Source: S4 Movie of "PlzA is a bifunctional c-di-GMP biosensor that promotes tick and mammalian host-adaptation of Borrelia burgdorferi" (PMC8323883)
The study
The authors use B. burgdorferi strains altered in making or binding the second messenger c-di-GMP, and test them in culture, in feeding ticks and in mice. Rrp1 is the spirochete's own c-di-GMP-synthesising enzyme.

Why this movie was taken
It is one of four motility movies (wild type, Δrrp1, ΔplzA and this one, cDGC). The cDGC strain is a Δrrp1 mutant (parent B31 5A18 NP1) carrying Slr1143, an HA-tagged, constitutively active diguanylate cyclase from Synechocystis, driven by the flaB promoter. Live spirochetes at mid-logarithmic growth were filmed in liquid medium (BSK-II) by darkfield microscopy, total magnification ×1000. There is no fluorescent marker: objects that scatter light look bright on a dark background. Single panel, 672 × 550 pixels, 298 frames. The methods give 10 s of acquisition per field; no clock or scale bar is printed.

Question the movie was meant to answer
How do spirochetes of this strain move in liquid medium (running, flexing, changing direction or staying in place)?

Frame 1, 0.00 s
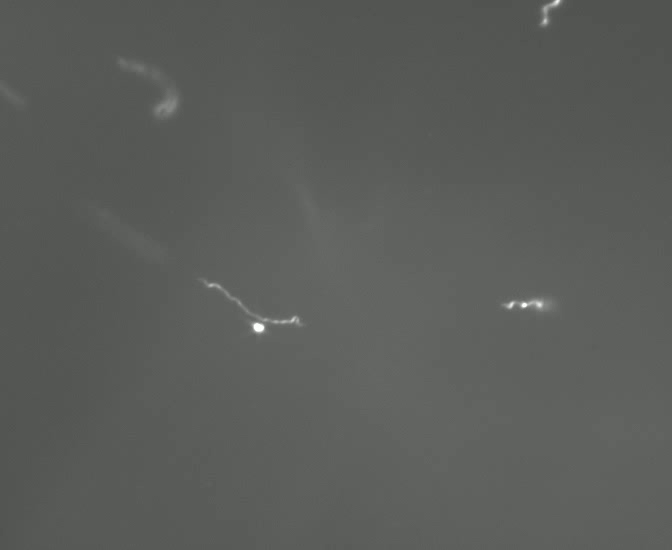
Each thread is a live *Borrelia burgdorferi*, a long, thin cell driven by flagella housed in its periplasm. From other work, motors near both poles turn these flagella, which wrap the cell cylinder and give it its wave shape. When the two bundles rotate in opposite senses, the cell runs. When they rotate in the same sense, it flexes without net travel, and swapping both reverses the run. Chemotaxis signalling coordinates the two ends.

Normally the sensor kinase Hk1 activates Rrp1 to make c-di-GMP, which PlzA binds. Here Rrp1 is gone and Slr1143 should supply c-di-GMP constantly, independent of Hk1. The movie therefore asks whether unregulated c-di-GMP supports running, flexing and reversing.

The cells look structurally intact: the best-focused spirochete carries small waves along its length and a broad bend near its middle, as expected if periplasmic flagella are assembled. Another shows a short wavy stretch that blurs at one end, so it probably tilts out of the focal plane, and a hazier cell is strongly curved. Such bends could be flexes or passive shapes; one frame cannot show whether the motors are turning. The bright sphere beside the central cell may be a membrane bleb, a round-body form or a medium particle.

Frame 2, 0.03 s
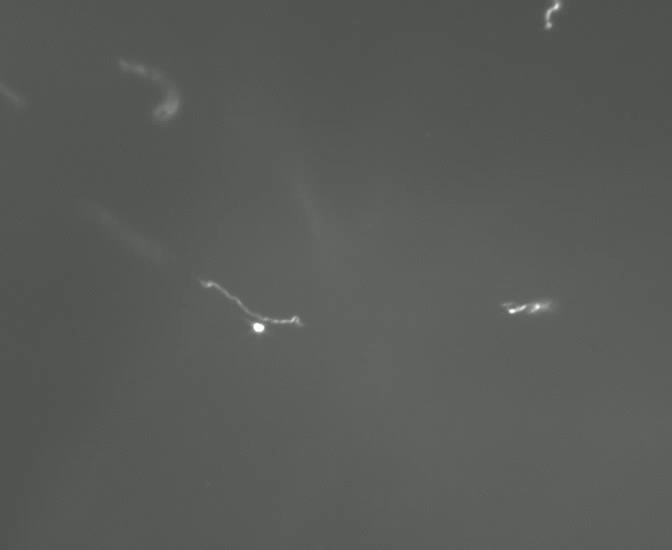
The flagellar motors are probably turning in at least some of these cells. In the tilted spirochete, the row of in-focus wave crests has become two slanted segments with a displaced tip, while the cell stays in place. The cell at the field's edge has also smoothed from a kinked to a more curved shape. Thermal jostling is unlikely to rearrange waves of a cell this long within one frame. In other work, *B. burgdorferi* waves cycle several times per second, so a visible phase change in about 0.03 s is plausible. Rolling or tilting could add to it, and two frames do not give wave direction.

The central cell changes mainly at the tip farther from the sphere, while its broad bend and opposite hooked end hold. That may reflect local flagellar activity at one end, or a small tilt. No cell clearly travels, but even a running spirochete would barely advance in this interval, so running and flexing remain unresolved.

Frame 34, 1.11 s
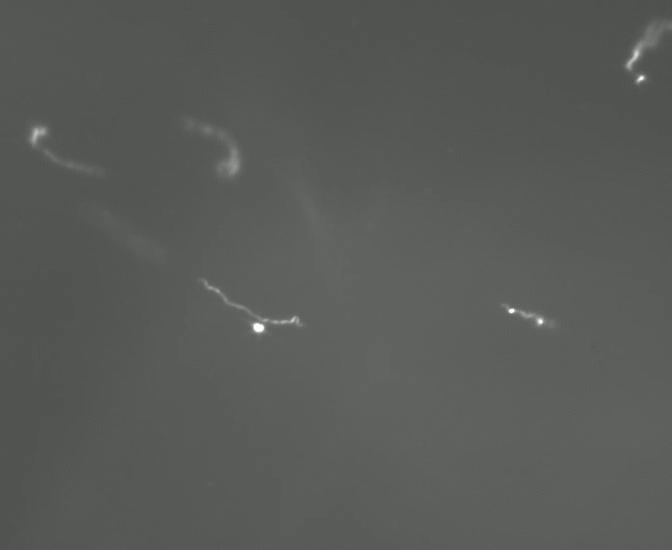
The spirochetes are bending rather than visibly running, and the travel seen here is probably flow of the medium. Three cells, the strongly curved one and two entering at the field edges, shift the same way at similar rates, one of them mostly sideways to its long axis. Independent swimmers would not share a heading, though slow swimming hidden within the drift is possible.

Within that drift, the curved cell's hooked end springs open and curls again twice in about a second, consistent with flagellar bending or rolling of a curved body. The central cell resists the flow, so it is probably stuck to glass: its sphere-side half holds while the other half keeps reshaping, switching the side it bows to near 0.6 s.

The tilted spirochete also stays put, and it drives a wave. Its crests step along the body from the free end toward the nearly fixed end about six times by 0.97 s, each cycle ending as a crest brightens near the fixed end. A repeated wave with one direction strengthens the case for turning motors, although a rolling, partly helical body could look similar. Its thrust would pull the cell toward its free end, away from the anchor. This c-di-GMP background therefore permits both bending and an ordered wave. The edge cell's earlier smoothing may partly reflect more of it drifting into view.

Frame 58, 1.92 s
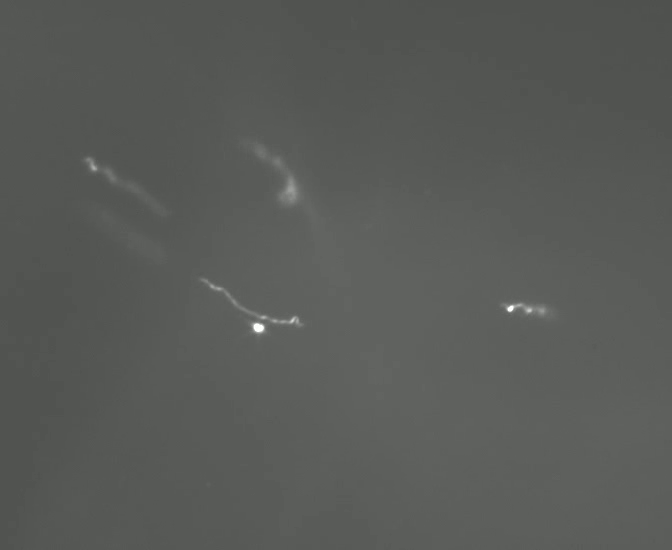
The free spirochetes keep bending without net progress of their own, because the medium still carries them. The newly entered cell and the strongly curved cell advance almost equally in the same direction, and the cell leaving the field moves at a similar rate.

Within this drift, the newly entered cell uncurls its hooked end in less than 0.1 s after 1.11 s, straightens, then bows gently to the opposite side before partly straightening again. The curved cell snaps its hook open by 1.21 s, holds it partly open for more than half a second, and is starting to curl it again at the end. Such fast, recurring shape changes favour motor-driven bending, although a curved body rolling around its long axis, or turning in the flow, could look similar.

The central cell reshapes its free half while the sphere-side half stays fixed. The tilted cell's wave slows: its far half comes fully into focus and holds for about 0.2 s, and only two cycles finish, near 1.58 and 1.82 s, both again travelling from free end to fixed end. Constant c-di-GMP production by Slr1143 is therefore compatible with bending and with a wave of steady direction; neither a run nor a reversal is evident yet.

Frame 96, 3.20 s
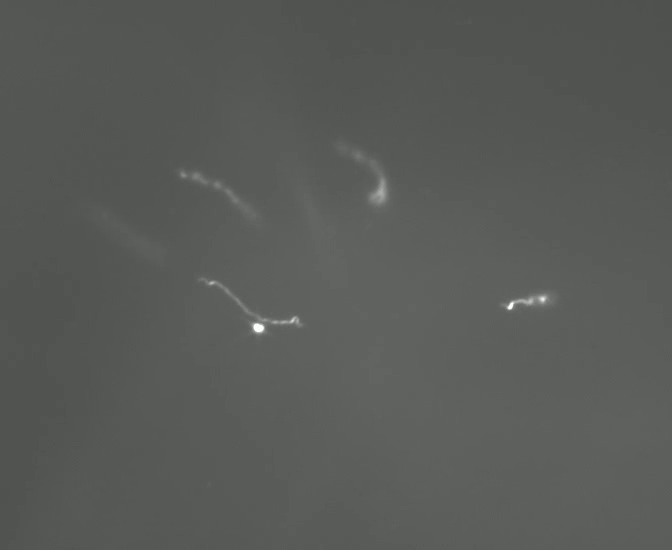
The spirochetes are still bending in place relative to the medium, and none has begun a run. The two free cells travel nearly the same distance in the same direction, and both slow briefly midway before picking up again. That shared change of pace fits uneven flow better than independent swimming.

The curved cell repeats its bending cycle: its hook springs open in less than 0.1 s, by 2.15 s, then re-curls over roughly a second. This recurrence favours turning flagella, although rolling of a bent body remains possible. The other free cell alternates between bowed and straighter shapes, ending with several crests along its body.

The central cell's free half flickers between two looks: a nearly straight shaft at 3.00 s, small waves again at 3.06–3.13 s, then straight once more at 3.20 s. *Borrelia* has a flat-wave body (PMC7225975), which should look straight edge-on, so this half is probably rolling or twisting back and forth rather than losing its waves.

The tilted cell is at its most active. About seven wave cycles run from free end to fixed end, fastest around 2.3–2.5 s, where they near the limit of the frame rate. Under Slr1143, an ordered wave is sustained, but effective running remains unproven because this cell is held.

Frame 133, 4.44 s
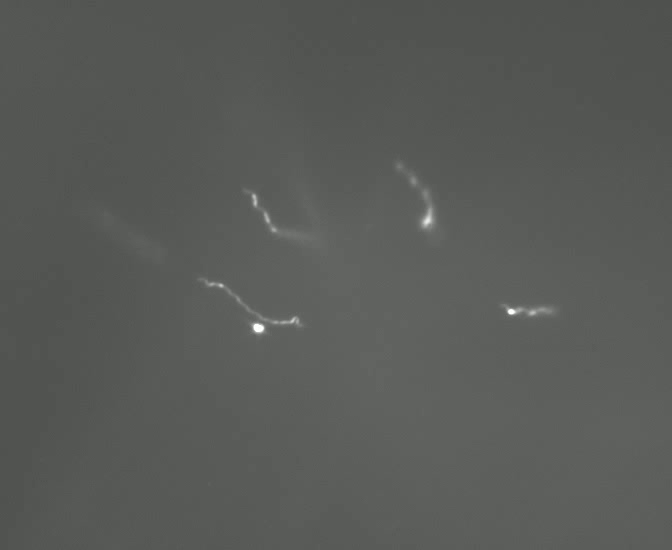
The spirochetes keep bending without running. Both free cells follow the same changing path: they advance, slow around 3.6–4.0 s, then veer toward the attached cells together. Separate swimmers would hardly turn in unison, so this is flow changing direction rather than reversals.

The newly entered cell gives the clearest flex: between 4.24 and 4.44 s its gentle bow becomes a sharp mid-body kink, with crests in focus on one half and the other half out of plane. In other work, such bends accompany the two flagellar bundles turning in the same sense, which is probable here.

The curved cell's hook swings out of focus by 3.60 s and stays mostly extended, so the opening I described earlier may be partly a bent body rolling.

The central cell's free half keeps alternating between straight and wavy, with waves at 3.47–3.54 s and from 3.80 s, as expected for a flat wave rolling or twisting.

The tilted cell shows two separate behaviours. Its axis swings one way and then the other, following the turns of the flow by roughly 0.1 s, so this rocking is probably passive. The wave along it is not explained by flow: five more cycles run from free end to fixed end whichever way the axis points. Slr1143 thus still supports active motors, but no run is visible.

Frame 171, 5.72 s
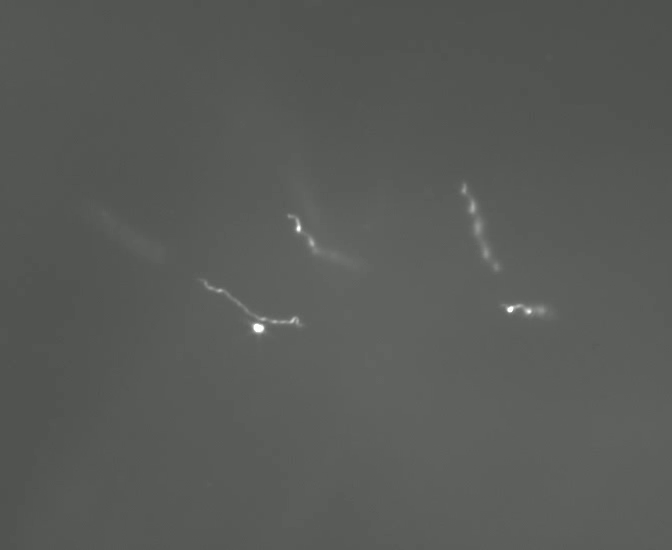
The curved spirochete now switches posture abruptly. Its far end hooks, extends near 4.98 s and hooks again until about 5.39 s, then the body straightens within about 0.15 s, leaving evenly spaced crests along its length that persist at 5.72 s. So fast a change favours a change in flagellar rotation, although rolling of a bent body could still contribute. In other work, running *B. burgdorferi* show a similar continuous wave, so the two bundles may now be cooperating.

A run is not established. Both free cells pause together around 4.9–5.1 s and then drift the same way, as expected for flow. The straightened cell does pull ahead, covering about 1.4 times the other's distance, but in the same direction and obliquely to its long axis, so faster flow at its depth could explain the gain.

The other free cell's kink relaxes by 5.08 s and partly returns, consistent with flexing. The tilted cell completes only three wave cycles, near 4.75, 5.12 and 5.62 s, again toward its fixed end, with still spells between them, so its wave is slowing. The central cell's free half regains waves at 4.8–4.95 s and then straightens gradually, with a sharper bend beside the sphere by about 5.7 s.

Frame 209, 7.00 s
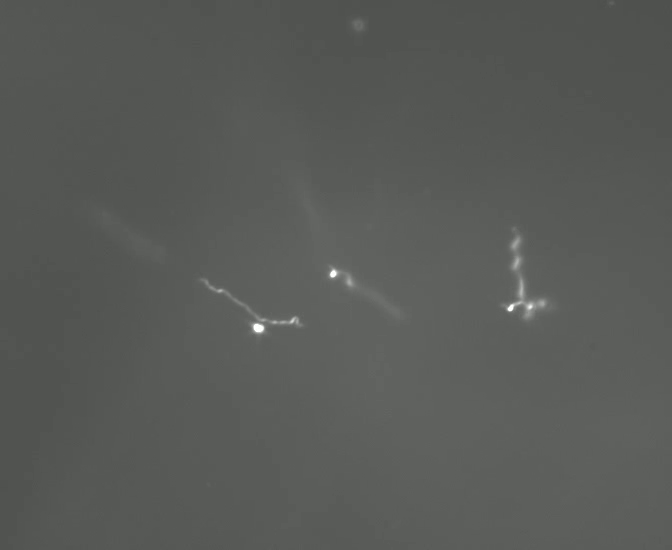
The free spirochetes keep changing shape while the medium carries them, and still none runs. Both move together, slowing and turning sideways after about 6.6 s. A rounded, out-of-focus object that enters during this interval also slows and turns. If it is a non-swimming particle or round body, it supports flow over propulsion.

The formerly curved cell's even wave, which I took as possibly run-like, does not last: by 6.57 s its body has bowed, then its crests stay distinct mainly in the trailing half while the leading half smooths. This favours changing flagellar output or rolling over sustained, coordinated thrust. The other free cell loses its mid-body kink by 6.16 s and stays straighter, with one end probably pointing through the focal plane.

The drifting cell overlaps the held, tilted cell from about 6.4 s without displacing it, so contact is unproven. The held cell is mostly still: it makes a single wave cycle at about 6.16–6.26 s, while its axis tilts and recovers with the flow. Its motors have therefore gone from several cycles per second to about one, before the drifter overlaps it. The central cell changes slowly, its bend beside the sphere easing near 6.1 s and sharpening again by about 6.65 s. Under Slr1143, bending continues without demonstrated running.

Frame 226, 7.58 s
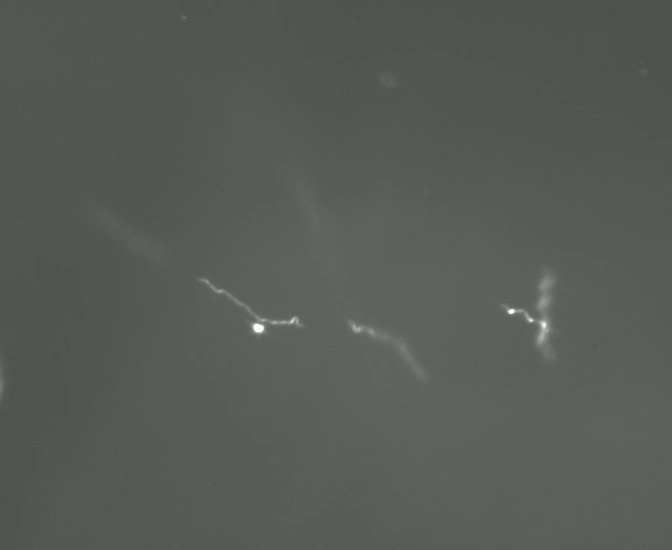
The medium, rather than propulsion, still carries the free spirochetes. The central-field free cell, the rounded object and a small speck all move along a similar new path and speed up together after about 7.27 s. The speck is too small to be a whole spirochete, which strengthens the case for flow.

Within that drift, the same free cell flexes. It starts straight, with one tip probably pointing through the focal plane. From 7.37 s the tip resolves into several crests, and by 7.58 s a bend has formed mid-body. The bend is probably flagellar, though rolling of a tilted body could contribute.

The formerly curved cell slides across the held, tilted cell. They are therefore not firmly attached to each other, although the drifter lags the other drifting objects, from slower flow at its depth or slight contact. Its outer crests blur as it tilts or changes depth. The held cell keeps its near end fixed, makes one wave cycle at about 7.31–7.37 s, then swings its far half downstream as the flow speeds up; flow, or drag from the passing cell, probably causes that swing. The central cell stays unchanged. Bending continues under Slr1143, and no run or reversal is evident.

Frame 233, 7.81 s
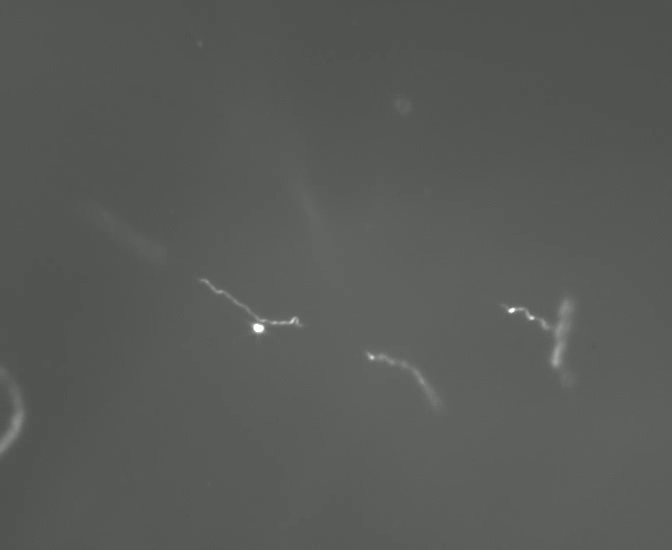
The free spirochetes still ride the medium, but one now shows a fast cycle at its tip. The central-field free cell's trailing tip changes from a small hook to a compact bright point by 7.68 s, opens into crests at 7.74–7.78 s, then becomes a point again at 7.81 s. The repeat of about 0.13 s falls within the several-per-second range reported for *B. burgdorferi* waves. It is therefore probably motor-driven wave motion or body rotation seen partly end-on, though this is little more than one cycle. The mid-body bend persists, so the wave is not producing a straight run.

This cell, the formerly curved cell, the rounded object and the speck all shift by similar amounts in the same direction. The formerly curved cell no longer lags while still crossing the tilted cell, which argues against appreciable adhesion between them. The tilted cell keeps its near end fixed and makes no wave cycle, and the central cell is unchanged. A strongly bowed spirochete comes further into view along a broadly similar path. Slr1143 still permits wave motion, without demonstrated propulsion.

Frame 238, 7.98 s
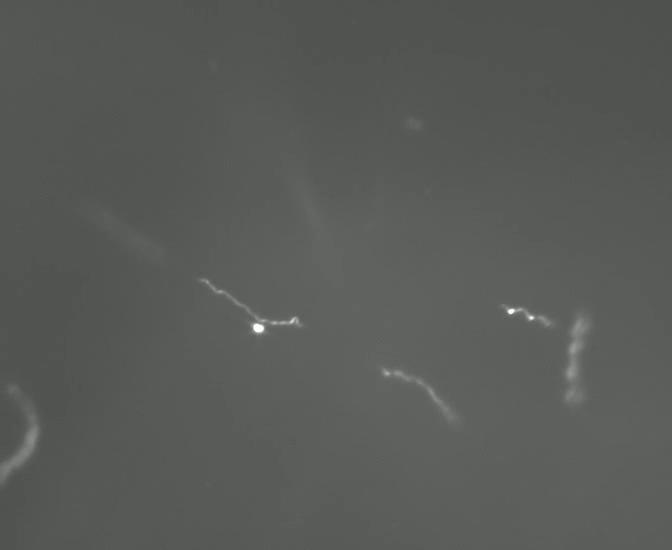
The held, tilted spirochete drives a wave along its body without travelling. Its near end stays in place while its bright crests change: by 7.88 s the brightest point lies in the far half, and by 7.95 s the near half is brightest again and the earlier pattern is back. The whole episode takes about 0.1 s and then the pattern barely changes to 7.98 s, so this is one discrete cycle, as in its earlier cycles from free end to fixed end, followed by rest. Motor-driven wave motion or body rolling explains that better than flow.

The free cell's tip does not clearly return to a compact bright point by 7.95 s, so the regular tip cycle I proposed is weakened. Its mid-body bend sharpens around 7.91 s and then eases, consistent with flexing.

The formerly curved cell passes clear of the held cell without dragging it away, confirming that they were not firmly attached. It drifts along with the bowed cell, the rounded object and the speck. The central cell is unchanged. Under Slr1143, bending persists, but no run or reversal is evident.

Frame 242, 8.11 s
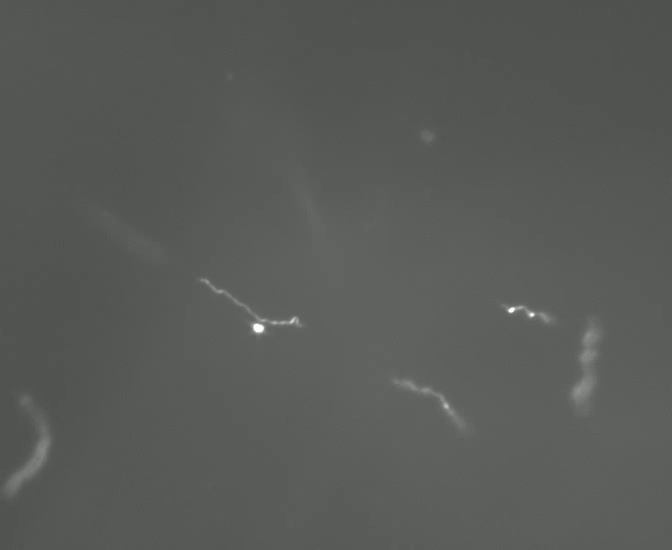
The free spirochetes keep bending while the medium carries them. The formerly curved cell gives the clearest change: it holds evenly spaced crests until 8.05 s, then by 8.08 s one half merges into a slanted, bent stretch while crests persist in the other half. So local a change, within about 0.03 s, favours a shift in flagellar output, or the body rolling a bend into view. The central-field free cell sharpens its mid-body bend again, and a bright point appears there, probably where the body turns partly end-on.

Neither change yields thrust that can be detected, because both cells, the bowed cell, the rounded object and the speck shift along similar paths. The bowed cell keeps its arc throughout, so it may be passively curved, though defocus would hide small waves.

The held, tilted cell rests after its single cycle: its crests stay where they are, and its axis tilts back slightly as the flow becomes less steep. Its motors therefore work in separate cycles with pauses, not at a steady rate. The central cell is unchanged, and no run or reversal is evident.

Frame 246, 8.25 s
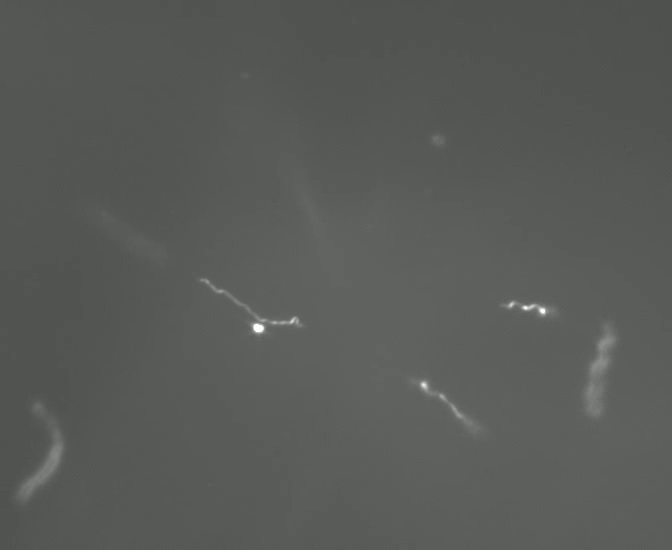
The spirochetes flex in short bursts while the medium carries the free ones. The formerly curved cell finishes the bend it began at 8.08 s: one end kinks more sharply through 8.18 s, then opens by 8.25 s into a nearly straight body with crests. A bend that forms and relaxes in under 0.2 s is probably a brief change in flagellar rotation, though rolling could turn a fixed kink out of view.

The held, tilted cell barely changes until 8.18 s. By 8.25 s its brightest point has moved from the near half to the far half and its crests have rearranged. This resembles the 7.88 s shift, and fits intermittent motor-driven waves or rolling better than a steady cycle. The central-field free cell straightens, and its bright point fades mid-body as another appears near its trailing end.

The central cell stays equally sharp, so a focus change does not explain these events. The free cells, rounded object and speck still drift broadly together, so bending under Slr1143 yields no evident run or reversal.

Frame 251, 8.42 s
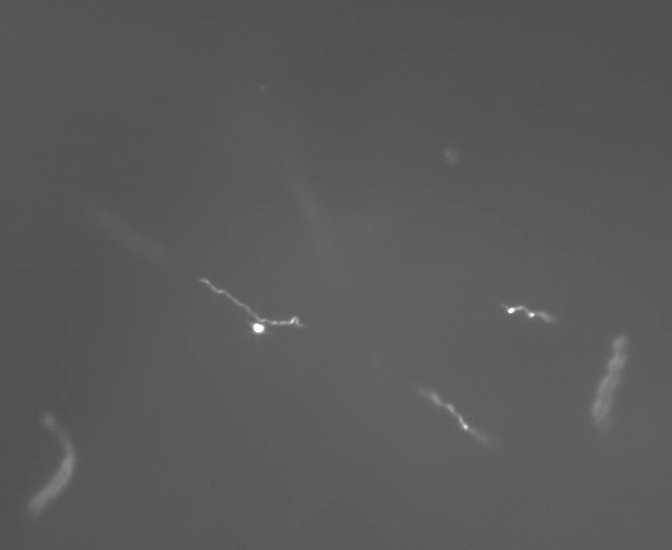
The held, tilted spirochete finishes another single wave cycle without travelling. With its near end fixed, crests come into focus along almost its whole length by 8.28–8.32 s. By 8.35 s a crest has arrived beside the near end and become the brightest point, and the far half then blurs while that pattern holds to 8.42 s. As in its earlier cycles, the result fits crests advancing by one spacing toward the fixed end, then stopping. This is probably one flagella-driven wave cycle or one turn of a rolling body, with activity stopping between cycles.

The central-field free cell stays nearly straight while its trailing bright point fades and one in its leading half strengthens, probably as different turns of its wave pass through focus during rolling or tilting. The formerly curved cell's crests soften, though defocus makes flattening uncertain.

These cells, the bowed cell and the rounded object all shift by similar amounts in nearly the same direction, so flow still accounts for their travel. The central cell is unchanged; no run or reversal is evident.

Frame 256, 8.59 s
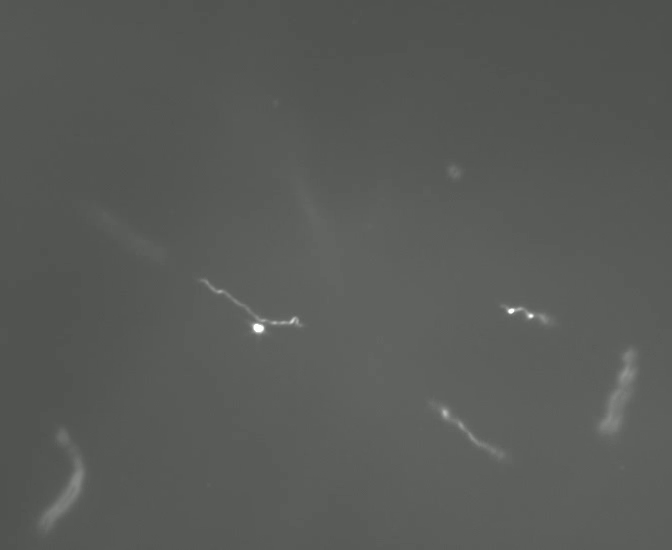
The central-field free spirochete is probably rolling or tilting as flow carries it, rather than sending a clear wave along its body. The bright point in its leading half fades by 8.45 s and its leading end comes into better focus. A crest in its trailing half then brightens from 8.52 s while keeping nearly the same place on the body. Bright points have now favoured the trailing, leading and trailing halves again since 8.25 s. Flagellar rotation could drive this, but flow could also tilt the cell passively.

The formerly curved cell's lower end becomes blunter and its body looks shorter, consistent with a small bend or tilt at that end. Both free cells, the bowed cell and the speck still move together; the rounded object moves less sideways, perhaps because flow differs at its depth.

The held, tilted cell keeps its crest pattern, extending the pause that began around 8.35 s and supporting intermittent activity. The central cell is unchanged, and no run or reversal is evident.

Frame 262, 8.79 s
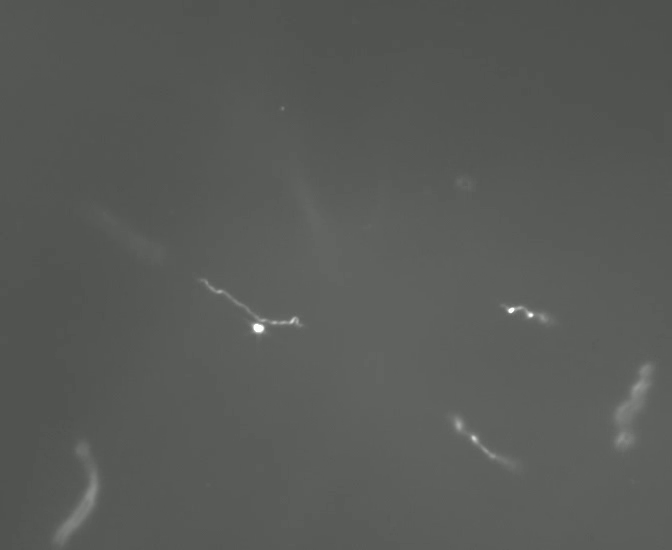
The formerly curved spirochete develops its small end bend into a sharper one as flow carries it. Its blunt lower end narrows just behind the tip by about 8.69 s, then looks almost separate by 8.79 s, while the adjoining body becomes more zigzag. This probably reflects one end bending or rolling through focus, not the cell dividing. It builds over about 0.2 s, more slowly than the abrupt switch at 8.08 s, so passive rotation remains possible.

The central-field free cell's trailing crest blurs as the next one inward sharpens from 8.65 s, and its leading end fades. Both crests keep nearly the same places on the body, again favouring rolling or tilting over a travelling wave.

The free cells and particles still move in broadly the same direction, though the bowed cell goes somewhat farther, probably because flow differs with depth. The held, tilted cell stays quiet, extending its pause beyond 0.4 s, and the central cell is unchanged. No run or reversal is evident.

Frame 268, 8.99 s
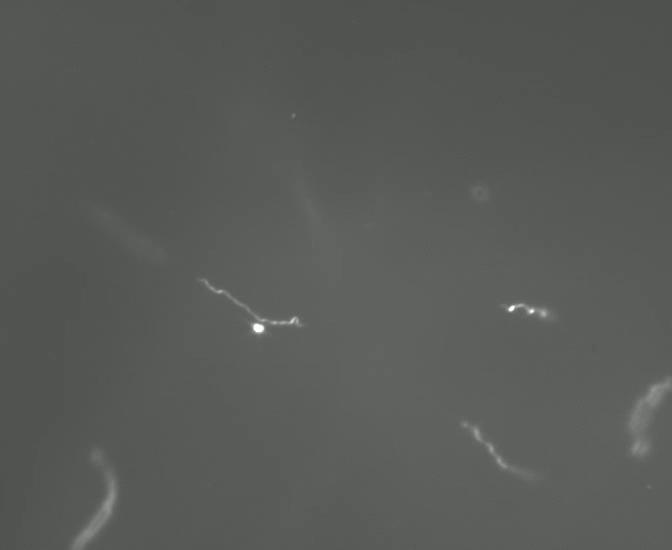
The formerly curved spirochete now bends along its whole body as it drifts. Its zigzag opens into a broad arc from about 8.92 s, and the lower end that looked almost separate stays with the body, supporting bending or rolling rather than division. The smooth build-up over about 0.1 s fits flagellar bending, but passive rotation remains possible.

The central-field free cell brings its trailing tip into focus from about 8.89 s and shows several crests along that half, while its leading end angles away and stays blurred. Allowing for drift, the crests keep their places on the body, so rolling or tilting, perhaps with a flex at the leading bend, again fits better than a travelling wave.

Both cells, the bowed cell and the rounded object shift by similar amounts along similar paths, so flow still accounts for travel. The held, tilted cell only slightly sharpens its far crest, and the central cell is unchanged. No run or reversal is evident.

